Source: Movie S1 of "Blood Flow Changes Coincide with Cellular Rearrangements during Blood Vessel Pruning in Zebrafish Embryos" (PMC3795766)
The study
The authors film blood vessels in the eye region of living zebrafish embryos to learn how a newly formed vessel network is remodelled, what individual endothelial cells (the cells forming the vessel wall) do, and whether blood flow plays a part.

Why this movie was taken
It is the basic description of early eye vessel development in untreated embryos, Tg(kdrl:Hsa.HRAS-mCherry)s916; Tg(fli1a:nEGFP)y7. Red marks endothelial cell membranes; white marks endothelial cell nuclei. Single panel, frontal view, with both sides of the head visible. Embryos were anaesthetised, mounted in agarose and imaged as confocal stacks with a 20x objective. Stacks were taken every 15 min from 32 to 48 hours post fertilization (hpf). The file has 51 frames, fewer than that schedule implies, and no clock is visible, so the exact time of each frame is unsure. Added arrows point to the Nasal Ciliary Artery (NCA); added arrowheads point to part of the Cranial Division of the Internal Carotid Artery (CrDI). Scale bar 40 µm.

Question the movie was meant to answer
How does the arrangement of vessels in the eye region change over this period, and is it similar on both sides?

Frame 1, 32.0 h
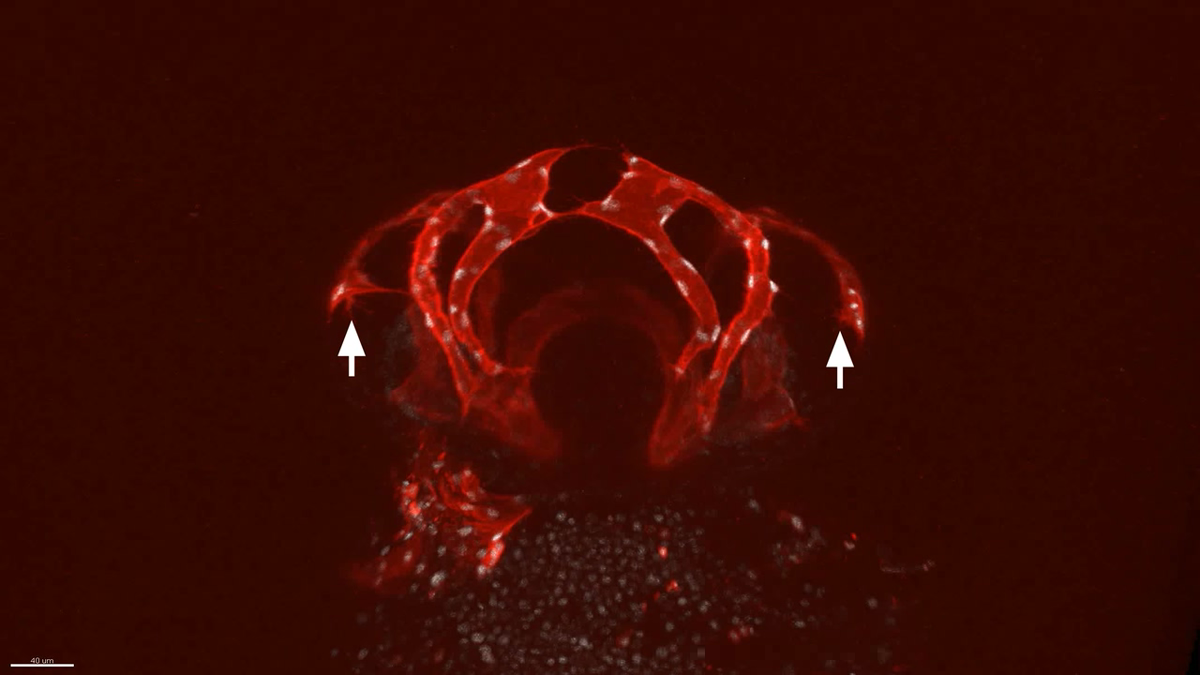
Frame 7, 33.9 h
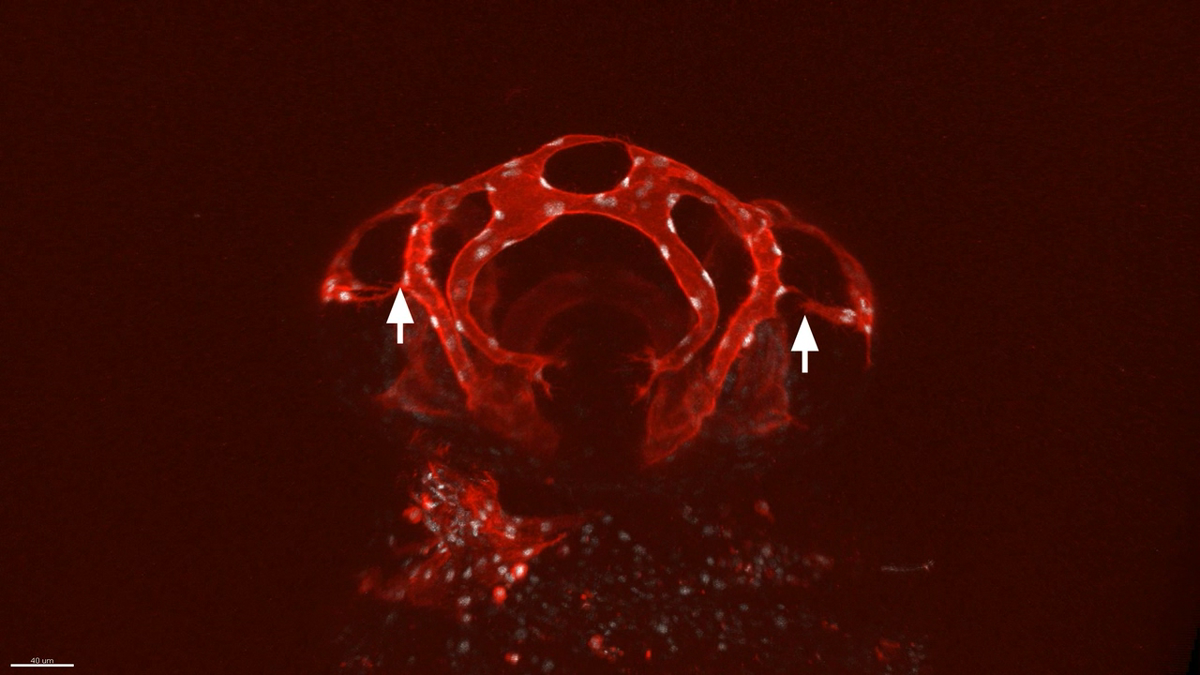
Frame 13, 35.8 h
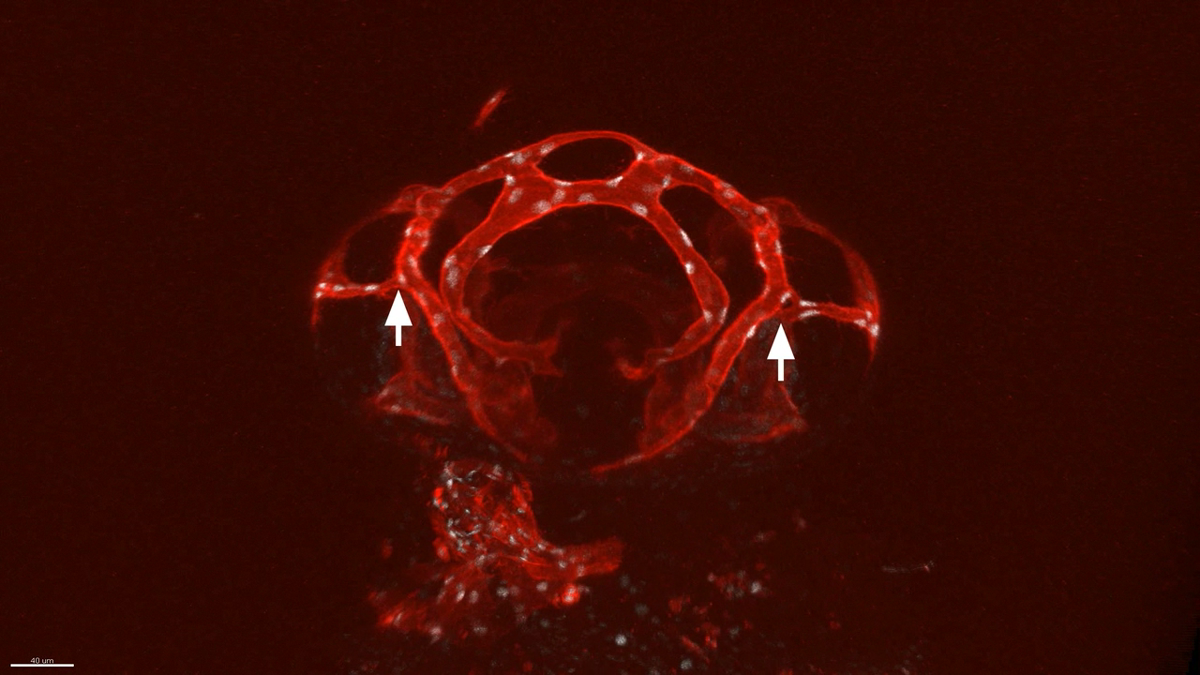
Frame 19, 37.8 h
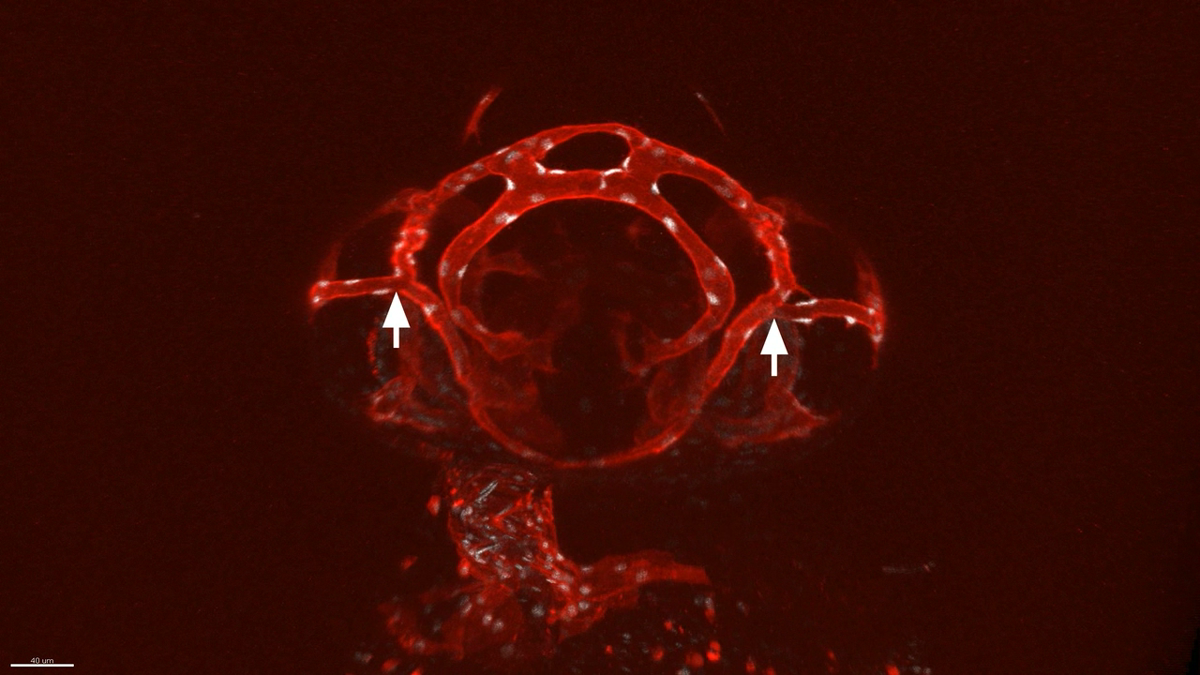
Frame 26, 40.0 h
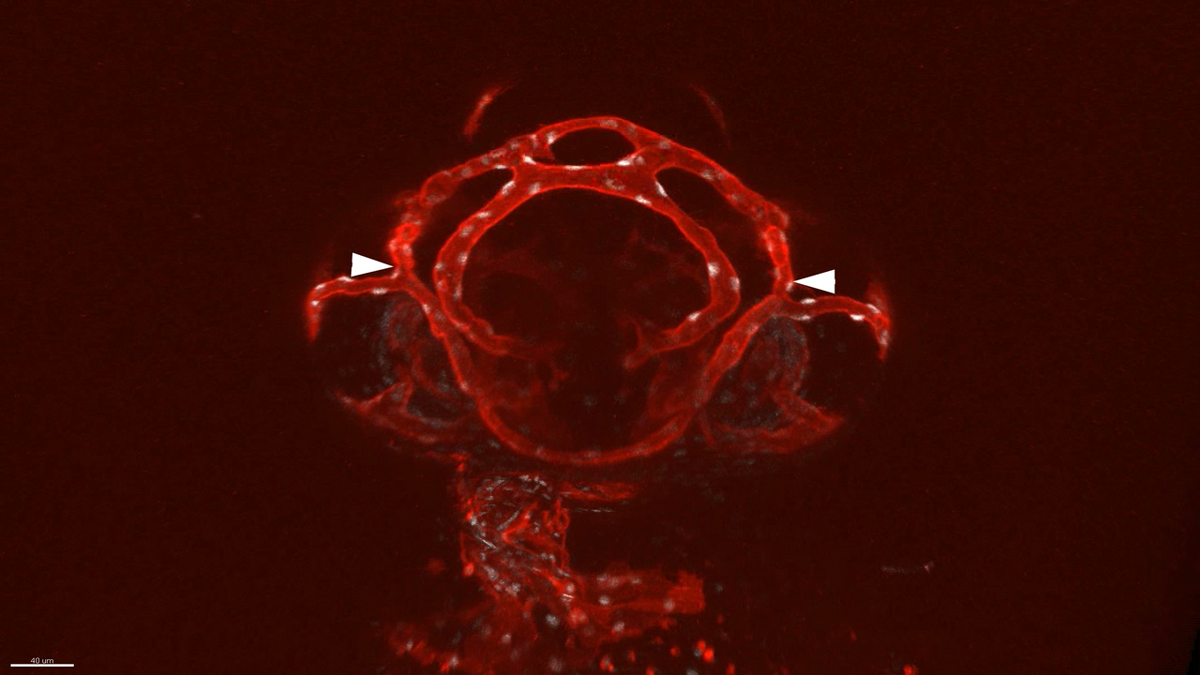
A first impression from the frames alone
The late side leads in forming the ventral arc, so the left-right offset is not one global head start. From about 33.3 to 36.5 h the outer vessel on the side with the later NCA sends the longer, brighter extension to the ventral midline. The other side's extension becomes evident only around 35.5 h, and a continuous arc is present by 36.8 h. This reverses the order seen for NCA connection, CrDI separation and eye-arc closure. If the extension is real growth, it argues against one whole side simply being older and favours local timing per vessel, for example NCA connection setting the pruning clock. Head roll bringing one vessel into the imaged volume earlier is the main alternative.

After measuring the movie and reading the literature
The late side leads in another vessel
In one zebrafish embryo, the side of the head whose eye artery connected late, and whose old vessel was pruned late, was nonetheless ahead in growing a new vessel to the ventral midline, so one side was not simply older than the other.

The decisive tests could not be run: there is one embryo, no z-stack, no flow record by side, and none of the other five movies shows both sides with the ventral midline. What follows is therefore an observation in 1 of 1 embryo.

Two vessels grow toward each other beneath the brain and join as a ventral arc. The image-right extension is visible from frames 7-8 and the left from 9-10; the gap closes at 16. At frame 12 the right tip is about 10 pixels from the approximate midline, the left about 74. Equal distances are reached about five frames apart. Tips were read by eye; automatic fronts give the same order but are unstable on the left.

A vessel already present might have rolled into view. Three of three arc nuclei that I could follow move toward the midline, while 14 of 15 background tracks barely move. The left and right ring halves rise by 6.4 and 6.3 pixels, and the midpoint between the eyes stays fixed. The deep sheets do shift unequally, and the earliest left extension has no clear leading nucleus, so the left onset is the weakest part. My first left nuclear track was captured by a stationary nucleus and has been replaced.

The other two events measured run the opposite way. The left NCA joins at about frames 5-6, the right thick branch at 10-11; the left CrDI is separated by 36-37, the right keeps a strand to 45-47. Eye-ring closure was not measured.

So one uniform head start cannot order all three events. The cause is untested. NCA connection and pruning are linked in the paper, leaving about two independent comparisons, whose signs could easily differ by chance. Local timing variation is the plainest account; a trade-off between NCA connection and the same side's ventral sprout, or an effect of the nearby heart, remains possible. That NCA connection sets the pruning clock fits both sides but is not tested here.

Only the source paper's Figure 1 shows this experiment; the arc is open at 33.5 hpf and closed at 36, unlabelled. Figures 2-4 do not show the midline, though Figure 4F already plots hours of spread in pruning. The nearest paper opened, PMC5405983, notes a delayed left CrDI in one embryo. What is left as new is the crossed order between neighbouring vessels. It is a modest new case of known timing variation.

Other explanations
1) Roll or entry from outside the z-stack. For: no z-stack; deep sheets shift unequally (1.8 v 4.8 px). Against: a check symmetry and 3 of 3 moving nuclei among 14 of 15 static tracks. About 5%; least well excluded for the left tip at f9-11, where no well-separated leading nucleus is seen. 2) Left sprout masked early by the sheet or heart. For: it borders both, and the threshold front is unstable. Against: left tip is clear from f10 and the f12-15 inequality lies largely clear of the sheet. Could change onset by a frame or two; about 10% that it creates the whole lead. 3) Trade-off: early NCA connection slows the same side's ventral sprout. For: opposite signs. Against: no flow data, n=1. About 10%. 4) Fixed left-right environment, e.g. heart beside the image-left sprout. For: proximity. Against: no replicate. About 10%. 5) One whole-side head start alone: about 5%, contradicted by 1 of 3 events. These are not mutually exclusive.

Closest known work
Nearest: PMC5405983 (Hashiura 2017), opened in passages: zebrafish eye-vessel time-lapse; states that left CrDI extension was delayed in the embryo shown, and that branches of both sides meet at the midline (ACeV). Same: side-specific timing and midline joining. Left as new: opposite order in neighbouring vessels of one embryo, and timing of this ventral arc. PMC3795766 (source), opened: arc before/after only; Figure 4F shows spread of pruning times. PMC4406013, opened in passages: CrDI-PMBC joining at 21-22 hpf; no side order in passages. PMC8918806, opened in passages: brain vessels highly left-right symmetric at 2-5 dpf; later and not event order. PMC9167625, opened in passages: nothing on this. PMC4401649: search abstract only, pruning mechanics elsewhere.

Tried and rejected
Automatic left nuclear track of a check: captured by a stationary nucleus, replaced by the blob list of a check. Automatic left fronts: threshold-dependent. Ridge kymograph: converging fronts, left base not isolated. General linking in a check did not recover the fast arc nuclei as long tracks, so its moving-nucleus test failed and only its static tracks are used. Head roll: tested and not supported. S2-S6 checked for a bilateral ventral view: 0 of 5. Searches for the arc's name and bilateral timing: no match; palatocerebral artery was only a guess.

